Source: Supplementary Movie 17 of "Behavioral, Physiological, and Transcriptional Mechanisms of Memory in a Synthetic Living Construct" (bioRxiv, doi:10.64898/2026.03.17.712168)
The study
The authors work with basal Xenobots, self-assembled, cilia-driven bodies that form from ectodermal explants (animal caps) cut from stage-9 Xenopus laevis embryos, with no scaffold, sculpting or genetic editing. They contain no nerve or muscle cells. The authors study their movement, gene expression and calcium signals with and without brief chemical stimuli.

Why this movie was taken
It is a baseline recording, with no stimulus, of one mature day-7 autonomously motile Xenobot. GCaMP6s mRNA was injected into both blastomeres at the 2-cell stage for ubiquitous expression; this reporter is brighter when calcium rises. One panel, shown in grey. The Xenobot sits alone in an agarose chamber on a glass-bottom dish, not embedded or mechanically held. Confocal microscope, 25X objective. The methods give one image every 10 s, but the spacing in this file is unsure, so use the printed clock (h:min:s), which runs from 0 to about 14 min 54 s. Scale bar 100 µm.

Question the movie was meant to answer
What does the calcium signal do across the cells of an unstimulated Xenobot over about 15 minutes: does it change, where, and how are cells related in time?

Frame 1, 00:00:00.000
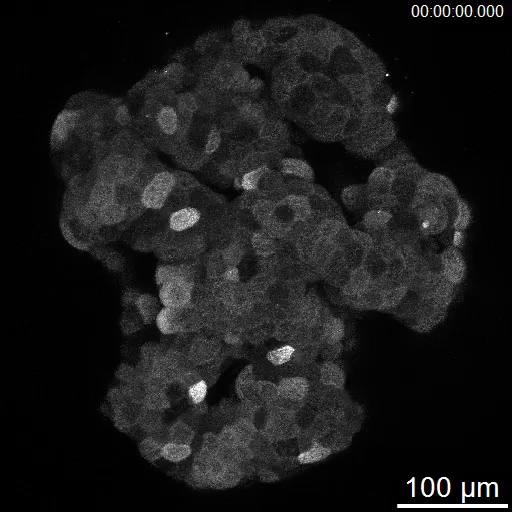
This Xenobot is a piece of embryonic frog ectoderm that has rounded up and differentiated on its own into a body roughly 400 µm across, with lobes separated by deep clefts. In other work, such explants form a mucociliary epidermis: multiciliated cells whose beating drives swimming, mixed with mucus-secreting cells, ionocytes and small secretory cells. With no nerve or muscle, any coordination would have to pass through epithelial routes such as gap junctions, secreted signals or mechanical coupling. Cytosolic calcium is a plausible carrier, since it can enter through membrane channels or be released from the endoplasmic reticulum, and it influences secretion, ciliary beating and contractility. GCaMP6s reports those rises, and this unstimulated recording asks whether they occur spontaneously and whether cells share them.

At the start most cells sit at a low, fairly even GCaMP6s level, while about a dozen compact cells, some 20–30 µm long, stand out. The two brightest flank a cleft in the lower lobe, and their immediate neighbours remain dim, so no wave or shared patch of activity is evident. These cells may hold high calcium, but unequal mRNA inheritance, cell type or depth in the optical section could also make them bright. Only change over time can separate these.

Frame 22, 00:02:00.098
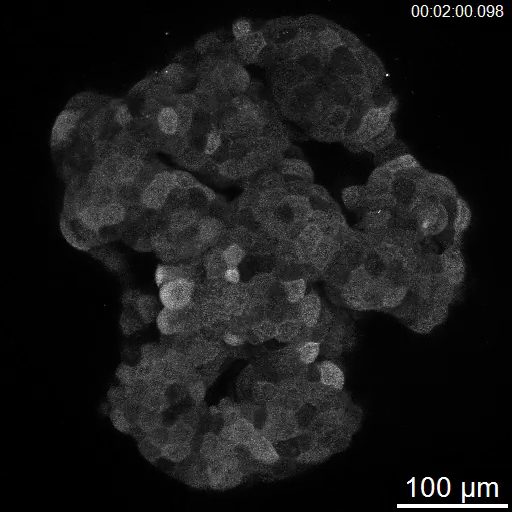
The unstimulated epithelium is generating its own calcium transients, mostly in single cells firing at different times. The two cells flanking the lower cleft lose their excess GCaMP6s signal within about 17 s while the body holds its position, so their earlier brightness was a calcium rise rather than unequal mRNA or focal drift. A cell on the left margin then peaks at 17–34 s. One near the bottom of the lower lobe is bright at 0 s, quiet, and bright again near 1:43, so at least some cells fire repeatedly. Others stay raised longer, such as a lower-lobe edge cell.

Coupling looks local at most. In the upper-right lobe one cell flares at 34 s, a strip of adjoining cells is raised at 1:08, and two cells beside it spike at 1:25 before the area goes quiet. A lower-lobe flare at 34 s is likewise followed by a dim patch at 51 s. Gap junctions or secreted ATP could link them, but chance overlap is possible. Brief spikes probably reflect release from the endoplasmic reticulum: in embryonic frog skin, multiciliated cells entering the surface layer show asynchronous, cell-autonomous transients of about 20 s that 2-APB blocks and that need phospholipase C (PMC12274442). No body-wide wave appears.

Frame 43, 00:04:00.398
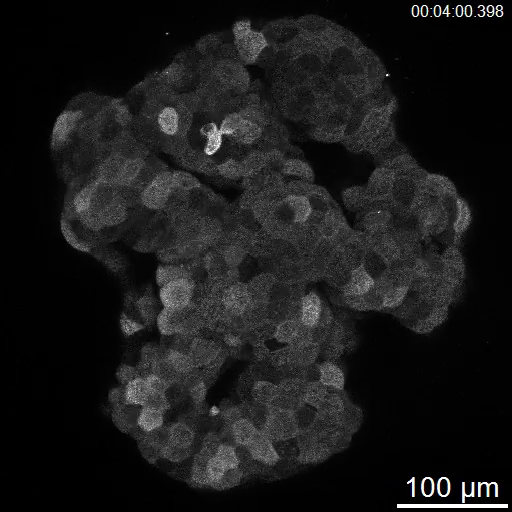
Calcium activity continues as asynchronous transients, and several cells now fire again, so each probably recharges its own stores between spikes. The two touching midline cells alternate: the lower is raised at 2:00, the upper at 2:17, and the lower far more strongly at 2:51–3:08. A neighbour could trigger each spike, but independent rhythms would look similar.

Cells can also change partners. An elongated cell at the right edge of the stalk rises at 2:17 with adjoining cells, and the signal then shifts to those below it at 2:34. The same cell flares alone at 3:08 and is still raised at 4:00, so coupling is not obligatory.

By 4:00 a touching cluster is raised in the lower lobe, as is a patch in the upper lobe beside an intensely bright, irregularly branched cell or cells. Local spread through gap junctions or released ATP is plausible, but onset order is unresolved. Activity remains patchy, and neighbouring lobes show no shared wave.

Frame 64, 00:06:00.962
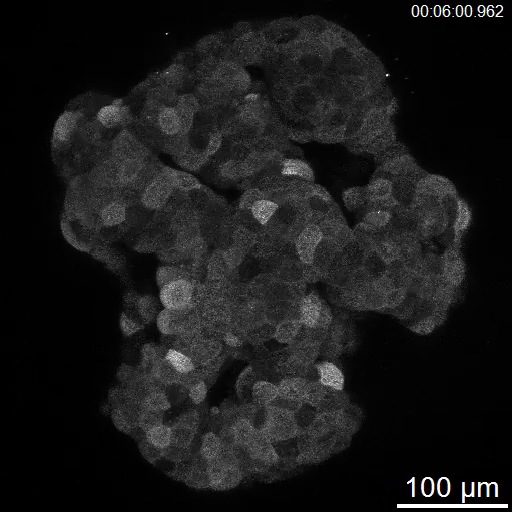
Calcium activity stays a mosaic of recurring transients with different time courses. A wedge-shaped cell in the central lobe is raised at 4:17–4:34, quiet from 4:52 to 5:43, then bright again at 6:00, about 100 s after its first spike. That interval would allow store refilling, though pump and channel recovery could also set it. In contrast, a cell on the shoulder of the lower lobe stays raised throughout and brightens, suggesting sustained entry or repeated release. A round cell on the left flank barely changes, so high reporter content could explain it.

The branched bright structure and its adjoining patch fade by 4:34, as does most of the lower-lobe cluster, so these elevations were transient too. At 5:43 two cells flanking the right-hand cleft peak together, but the tissue between them stays dim: there is no visible relay, and coincidence is possible. The upper-right lobe, where several adjoining cells fired near 1:08–1:25, is now nearly silent, so a region's activity comes and goes and its silence need not reflect a fixed cell type or low reporter.

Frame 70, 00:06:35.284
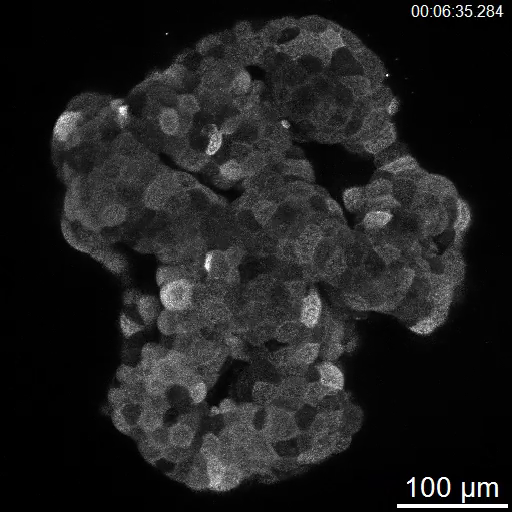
Calcium now rises in many cells at once, and cells near the body's outer margin lead. Between 6:18 and 6:35 the average GCaMP6s signal climbs by about a quarter: the outermost 15 µm brightens by about half, on all lobes, whereas cells more than 50 µm inside gain only about 15%. Sheets in the lower lobe and at the top of the upper-right lobe are clearly raised, while much of the core and the interior of the left lobe changes little. Scattered cells within the raised sheets stay dark and the body has not shifted, so neither a uniform brightness change nor focal movement explains this.

A margin-first rise would fit a signal reaching exposed cells from the bath or from flanks outside this section, or several outer sites starting together and recruiting inward through gap junctions or ATP. The path itself is not resolved.

Single-cell spikes continue on top. The central wedge-shaped cell drops by 6:18, whereas slender cells in the upper and central lobes flare by 6:35. An elongated cell on the stalk's right flank climbs steadily, and the lower-lobe shoulder cell begins to dim but stays raised.

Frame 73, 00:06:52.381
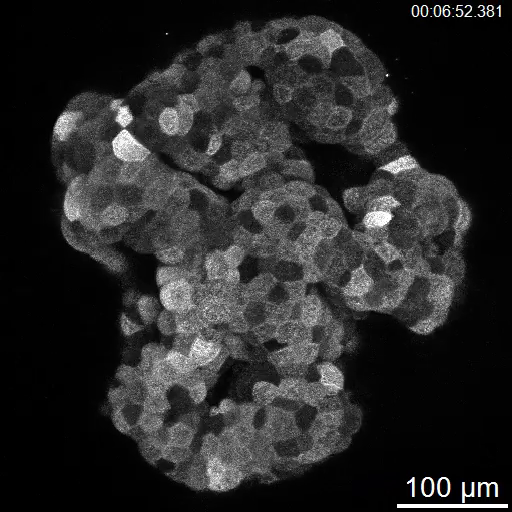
The Xenobot now raises calcium across most of its tissue at once. By 6:52 every lobe and the stalk have brightened by about 60–85% over their 6:18 level, so coupling or a shared trigger acts well beyond single neighbours. The margins had risen first, and the core, up to about 100 µm inside, catches up within 17 s. An inward wave carried by IP3 through gap junctions or by released ATP could do this, but so could a chemical or mechanical stimulus reaching all cells at slightly different times. In fly wing discs, tissue-wide calcium waves and local spikes likewise occur in one epithelium (PMC5317010).

Scattered single cells stay dark inside the brightened sheets, many gaining only 10–20%. A cell merely poor in reporter should brighten in proportion, so most probably do not share the rise. One of them, in the upper-right lobe, spiked about fourfold at 1:25, so its reporter works. A different cell type or weak coupling fits better. Their steadiness also rules out a simple brightness change.

Individual timing persists: a large polygonal cell at the upper-left cleft flares, while a slender upper-lobe cell and an oval cell at the stalk's right edge dim.

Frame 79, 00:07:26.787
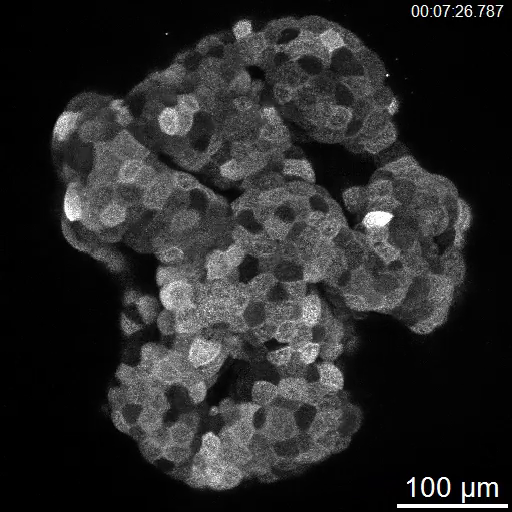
The Xenobot holds its shared calcium elevation rather than ending it as a brief spike: GCaMP6s stays essentially level in all lobes for at least another 34 s. Store release followed by calcium entry across the membrane could sustain such a plateau, though repeated release would look similar.

The upper-left lobe takes part like the rest. Its tissue had made most of its rise by 6:52 and gains only a little more by 7:09–7:26, while its large polygonal cell falls steadily from the 6:52 flare. Because the lobe and the polygonal cell rose within the same interval, the cell need not have triggered its neighbours.

Individual spikes continue on the raised background. The cell at the right-hand cleft fades, while by 7:26 single cells flare at the top edge and along the stalk's right side, so shared activity has not locked cells together. One right-lobe cell stays intensely bright throughout; it was dim earlier, so this is a strong, sustained response. The dark cells remain dark for the whole 34 s, which makes a brief refractory state unlikely and favours cells that do not join the shared rise.

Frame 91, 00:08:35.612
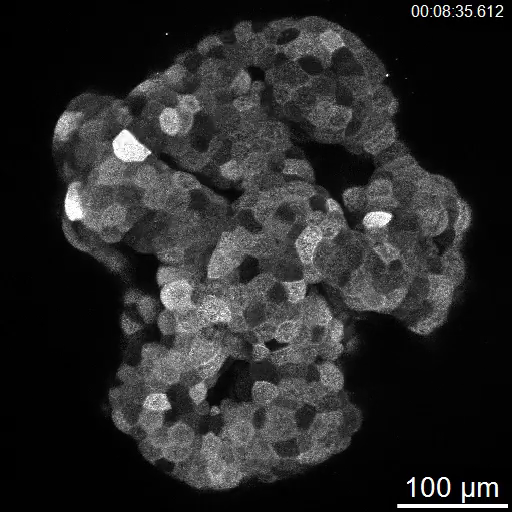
The Xenobot still holds its shared calcium elevation, with discrete single-cell spikes standing out on it. By 8:35 the typical cell keeps about 95% of its rise, so the plateau has lasted over 100 s with only a slight sag. Calcium entry or repeated release must nearly balance clearance by pumps; bleaching could account for part of so small a fall.

The polygonal cell at the upper-left cleft peaks at 7:43, partly recovers, and peaks again at 8:35. With its 6:52 flare, that makes three peaks about 52 s apart, so it is probably running a store release-and-refill cycle. It was quiet for the six minutes before the shared rise, which suggests that the shared rise supplies the drive. One cell touching it brightens by about a third at 8:01, just after the 7:43 peak, then fades slowly. A relay through gap junctions or ATP would fit, but so would chance.

Two cells on opposite sides of the lower cleft are both bright at 8:01 and fade by 8:18. By 8:35 separate cells flare in the central lobe, stalk and lower lobe with no visible relay between them, so independent firing remains plausible.

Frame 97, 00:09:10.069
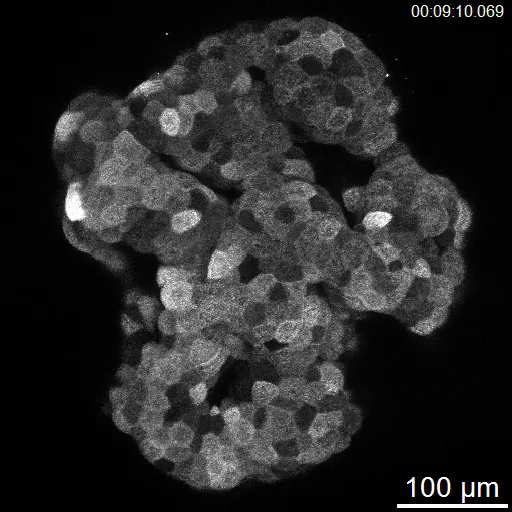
The Xenobot keeps most of its shared calcium elevation, close to 90% of the rise, while quick and slow single-cell responses play out on top of it. The polygonal cell at the upper-left cleft drops almost to its neighbours' level between 8:35 and 8:52, so its third spike ends within 17 s, probably as pumps clear a brief store release.

After that spike, the same touching cell that rose at 8:01 brightens modestly again by 8:52 and stays raised at 9:10. Two such followings fit a local gap-junction or ATP link without proving it.

Other cells rise more slowly: an oval cell farther down the same lobe is slightly raised at 8:52 and bright by 9:10, and a second wedge-shaped cell, beside the stalk, climbs. Meanwhile the flares on the central lobe's right flank, in the stalk and in the lower lobe fade at different rates, and a new one appears near the lower cleft. Two long-bright cells, on the left margin and in the right lobe, barely change near the recording's upper limit. Both were dim before the shared rise, so they hold high calcium rather than extra reporter.

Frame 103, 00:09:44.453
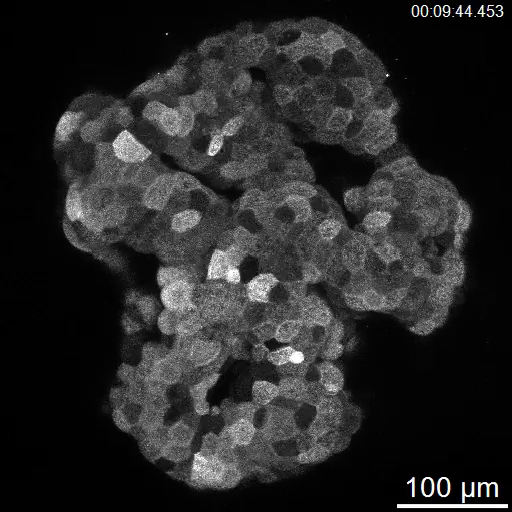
The Xenobot's shared elevation declines only slowly, to about 85% of its height, while single cells keep firing on it. The polygonal cell climbs again by 9:27 and is brighter still at 9:44, so its fourth rise comes later than a strict 52 s rhythm predicts. A store-refilling oscillator with a loose period would fit. The tissue just below it dims as it rises, so spread from this cell is not obligatory.

The two long-bright cells, on the left margin and in the right lobe, both fall sharply by 9:44, so even strong responses sustained for over two minutes can end in one cell while surrounding tissue stays raised.

In the upper lobe, a round cell dims as its touching neighbour brightens at 9:27, and both are dimmer by 9:44. This fits a local gap-junction or ATP relay, or chance timing. By 9:44, compact cells flare beside the stalk's wedge-shaped cell, in the stalk, at the lower cleft and at the lower edge, with no front linking them.

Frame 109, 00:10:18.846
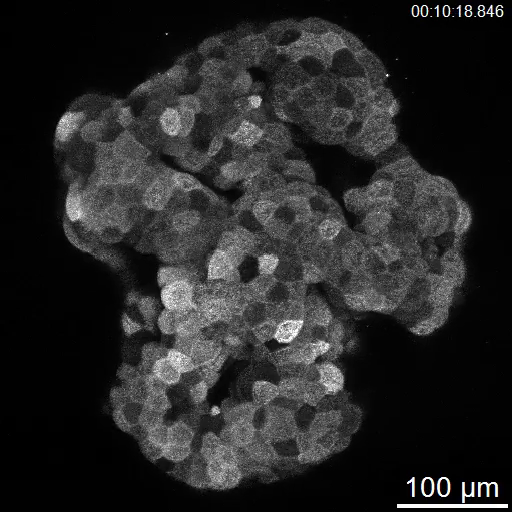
The Xenobot's shared calcium elevation persists, at about 80% of its height, and on it some single-cell spikes pass in sequence between adjoining cells. In the stalk, the cell that was bright at 9:44 fades through 10:01 to its neighbours' level by 10:18, while the small cell touching it climbs over the same period. At the lower cleft, a bright pair stays raised to 10:01 and fades, and the cell just across a narrow gap then flares strongly. IP3 through gap junctions could explain the first handover and released ATP could cross the second gap, though independent oscillators could align by chance.

Decay also varies within a cell: the polygonal cell's fourth rise takes about 34 s to subside, against 17 s for its third, suggesting longer release or slower clearance. The oval cell in the same lobe peaks at 10:01, then drops within 17 s. By 10:18 new activity appears in an adjoining pair on the lower lobe's left side and in two upper-lobe cells, without a connecting front.

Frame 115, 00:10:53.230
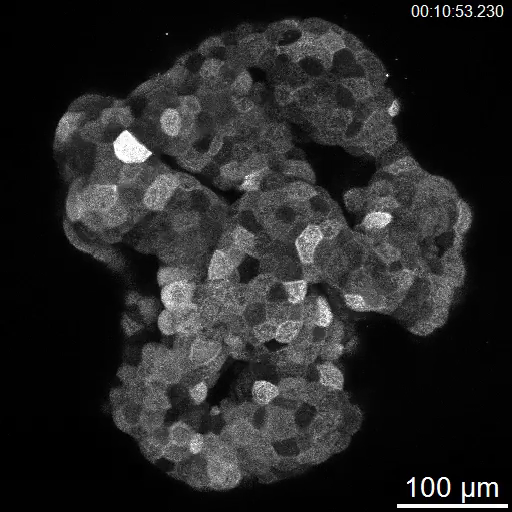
The Xenobot adds new single-cell spikes in almost every lobe while its tissue stays broadly raised, still at about three-quarters of the shared elevation. The polygonal cell at the upper-left cleft rises a fifth time, bright by 10:36 and the strongest cell in the field by 10:53. Its last peaks are at least 69 s apart, against about 52 s earlier, which would fit slower store refilling or weaker IP3 production as the shared elevation wanes. The tissue touching it does not rise with it, so even a large spike can remain private.

On the central lobe's right flank, a small cell fades while the larger cell touching it flares by 10:36 and holds to 10:53, a possible gap-junction or ATP handover. Other spikes lack an obvious trigger: cells in the stalk, right lobe and lower lobe rise apart from one another. The lower-cleft flare decays over 34 s, whereas the small stalk cell falls within 17 s, so release or clearance differs between cells.

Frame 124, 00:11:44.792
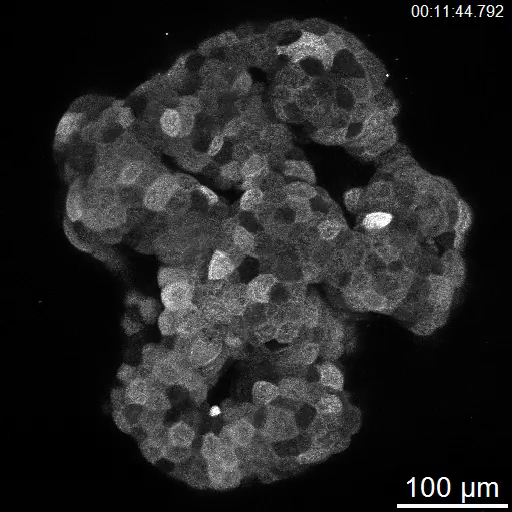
The Xenobot's shared elevation has ebbed to about two-thirds of its height, and single-cell spikes on it vary widely in duration even within one cell. The polygonal cell at the upper-left cleft peaks at 11:10, 86 s after its fourth peak, falls by 11:27 and matches its neighbours by 11:44. This fifth spike outlasts its third, which ended within 17 s; prolonged store release, added calcium entry or slower pumping could explain that.

In the central lobe, a small cell flares at 11:10 and decays as the stalk's wedge-shaped cell rises by 11:27 and holds. The tissue between them stays dim, so direct gap-junction relay looks doubtful; secreted ATP or coincidence remains possible. Likewise in the stalk, one cell goes quiet by 11:27 and another flares by 11:44 across a cell that never brightens.

Activity can still be regional: by 11:44 a continuous patch near the top of the upper-right lobe brightens around persistently dark cells. One of these spiked strongly by itself early in the recording, so they are better read as cells that stay out of shared rises than as cells without working reporter.

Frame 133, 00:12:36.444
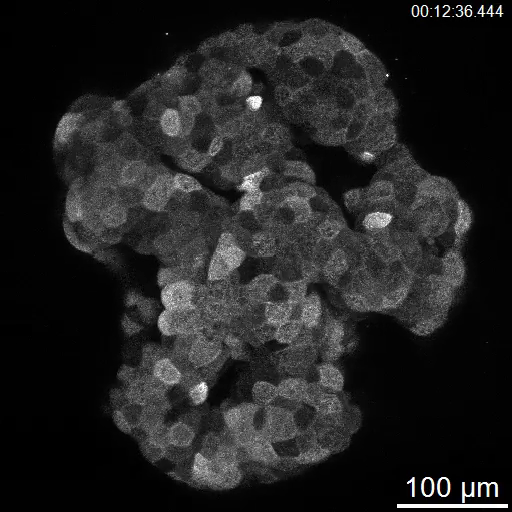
The Xenobot's shared calcium elevation now begins to end in earnest: between 12:02 and 12:36 it drops from about two-thirds to half its height across all lobes together. Stopped calcium entry or release, with pumps still running, would produce such a general fall. The upper-right lobe's patch goes down with it: it extends along the top edge by 12:02, fades by 12:19 and is gone by 12:36, while dark cells within it again take no part.

Contact sequences recur. The stalk's wedge-shaped cell dims gradually while the cell touching its upper side rises by 12:19 and stays raised at 12:36, so their signals overlap, as direct gap-junction coupling would allow. In the lower lobe, an elongated cell flares at 12:19 and drops to its surroundings within 17 s as adjoining cells above brighten modestly.

Across the lower cleft, one small cell fades by 12:19 as another begins to rise, becoming intense by 12:36. ATP could bridge that gap, but independent timing remains possible, especially since a small upper-lobe cell flares over the same period without raising its neighbours.

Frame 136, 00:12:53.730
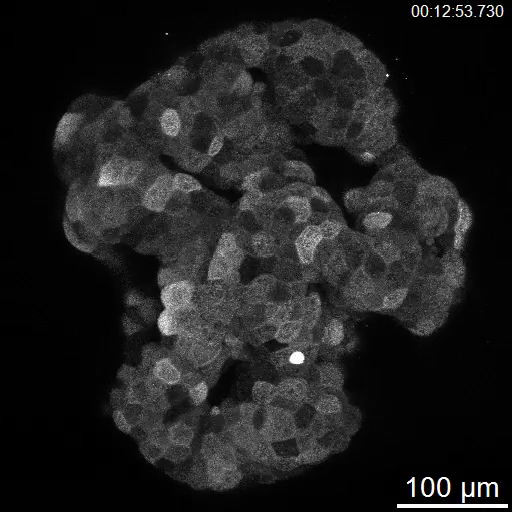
The Xenobot is losing its shared elevation quickly, from about half to a third of its height in one 17 s step, while single cells still switch on and off separately. Pumps are probably clearing calcium everywhere once its common source stops. In the lower stalk, a compact cell about 13 µm across goes from inconspicuous to the brightest in the field, while the tissue around it stays dim. A cell in the same spot flared at 8:01 and at 9:44–10:01, so this is probably a recurrent spiker, perhaps a small secretory cell or ionocyte, rather than a damaged cell or one drifting into focus.

Other cells shut down over the same step: the intense upper-lobe cell is gone, the midline pair falls sharply, and the lower-edge cell matches its surroundings. The right-lobe and lower-cleft flares fade only partly, so clearance differs between cells.

Two new flares have raised contacts, one in the upper-left lobe and one on the central lobe's right flank. Both neighbours were already slightly raised at 12:36, which allows gap-junction recruitment without proving it. The stalk's wedge-shaped cell and its upper partner now dim to similar levels, consistent with coupling.

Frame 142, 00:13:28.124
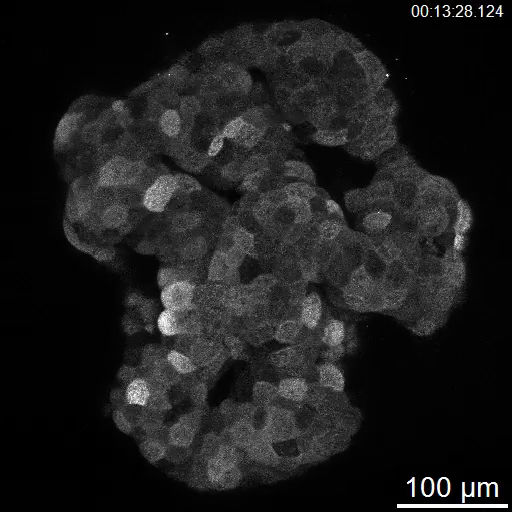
The Xenobot's shared calcium elevation is essentially over: the fall reaches about a fifth of its height by 13:10 and stops there, so most tissue sits slightly above its early resting level at 13:28. The last drop, from about two-thirds, took little more than a minute and came in all lobes together, unlike the margin-first rise. Loss of a common source followed by pump clearance would fit.

Single cells keep firing. The compact lower-stalk cell merges into its surroundings by 13:10, again a spike lasting under 34 s. An oval cell at the stalk's right edge then flares about 45 µm away and only partly decays by 13:28. Released ATP could link them, though cells between them do not brighten.

Two touching cells on the stalk's left edge stay raised throughout, suggesting continued entry or repeated release, while two cells on its lower right side climb steadily. By 13:28 a lower-lobe cell fades as the cell touching it brightens, and a slender upper-lobe cell, dimmer at 13:10, rises again with its adjoining cells. Both fit gap-junction sharing, but another lower-lobe cell flares intensely without raising its neighbours.

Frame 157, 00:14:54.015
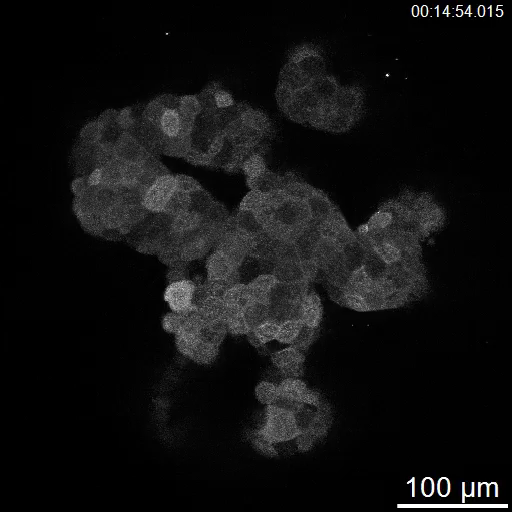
The Xenobot ends with its private calcium spikes and occasional pairing intact on a nearly resting background, then most likely tilts or lifts within its chamber. Between 14:36 and 14:54 large parts of its lobes vanish at once, while surviving cells such as the bright one on the stalk's left edge keep their places. The optical section therefore probably crosses a different depth; contraction or tissue loss would displace neighbours. Fixed specks beside the body stay equally bright, so focal drift is unlikely if they lie on the glass, and ciliary propulsion could move the unrestrained body. Missing cells cannot be called silent.

Before that, the intense lower-lobe cell is quiet by 13:45. Of the two touching cells on the stalk's left edge, the lower peaks near 14:02 and falls by 14:36 while the upper stays bright, so contact does not equalise their calcium. The cell below then brightens, a possible handover. The oval cell on the right edge fades and spikes again at 14:36, about 86 s after its 13:10 flare, which fits store refilling. Two nearby lower-lobe cells flare together at 14:19, so local coordination remains possible.

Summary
This Xenobot is a lobed body of frog ectoderm whose cells generate calcium rises without nerve, muscle or stimulus. From 0:00 to 6:18, activity is asynchronous: single cells or small contact groups rise, mostly for one or two 17 s samples, several repeatedly, while others stay raised for minutes. Endoplasmic-reticulum release, membrane entry and pump clearance are the likely machinery, but none is tested here.

Then one body-wide event dominates. By 6:35 cells near the outer margin of every lobe have risen, and by 6:52 the core and all lobes have followed, to about 1.7 times the earlier signal. The elevation holds flat to about 8:00, sags to about two-thirds of its height by 11:44–12:02, then collapses in all lobes together to about a fifth by 13:10. It lasts roughly 6 min at half height. Single-cell spikes and local sequences ride on it throughout and continue afterwards. At 14:54 much of the body leaves the optical section, probably by tilting or lifting, so calcium there is unreadable.

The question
The movie answers most of it. Unstimulated calcium clearly changes, in two ways. Private spikes occur in every lobe: the two cells flanking the lower cleft at 0:00 dim within 17 s, and different cells are bright at 6:35, 9:10 and 11:44. A shared rise (6:35 to about 13:00) includes about four-fifths of outlined cells. It is not an imaging change: dark cells inside the tissue hardly scale with it, fixed specks stay constant, and the body moves by less than about 2 µm before the last sample.

Outside the shared rise and fall, cells are only weakly related. Signals of cells about 16–22 µm apart correlate slightly (about 0.14, against 0 ± 0.01 with shuffled times), and little relation remains beyond 30 µm. Onsets in a near neighbour one sample later are no more common than chance (19 against 15 ± 4 before 6:18; 5 against 10 ± 3 during the elevation), so the apparent handovers are not evidence of relay. Cell outlines were approximate and the 17 s sampling cannot exclude faster spread. Nothing here identifies the carrier.

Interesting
The polygonal cell at the upper-left cleft is quiet for six minutes, peaks at 6:52, 7:43, 8:35, 9:44 and 11:10 (intervals 52, 52, 69 and 86 s), and is quiet again from 11:44. It oscillates only within the shared elevation and slows as that wanes, as a store-based oscillator with a fading drive would. Repetition is clear; the cause is a guess from one cell. Faster imaging with SERCA or IP3-receptor inhibitors could test it.

The shared rise starts at the margins but ends everywhere together. That could mean a bath-borne or mechanical trigger on exposed cells, several outer start sites, or an inward wave. Order is clear only as a trend over one sample. Imaging every second in three dimensions, with apyrase and gap-junction blockers, would separate these.

Scattered dark cells, including one beside the stalk's wedge-shaped cell, gain only 10–20% while neighbours gain 50–100%. Low reporter alone would scale in proportion, and one such cell in the upper-right lobe spiked fourfold at 1:25, so they probably stay out of the shared signal. They could be a separate cell type or poorly coupled. Identity is unknown; ionomycin would confirm reporter competence, and post-imaging staining for multiciliated, mucus-secreting and ionocyte markers would identify them.

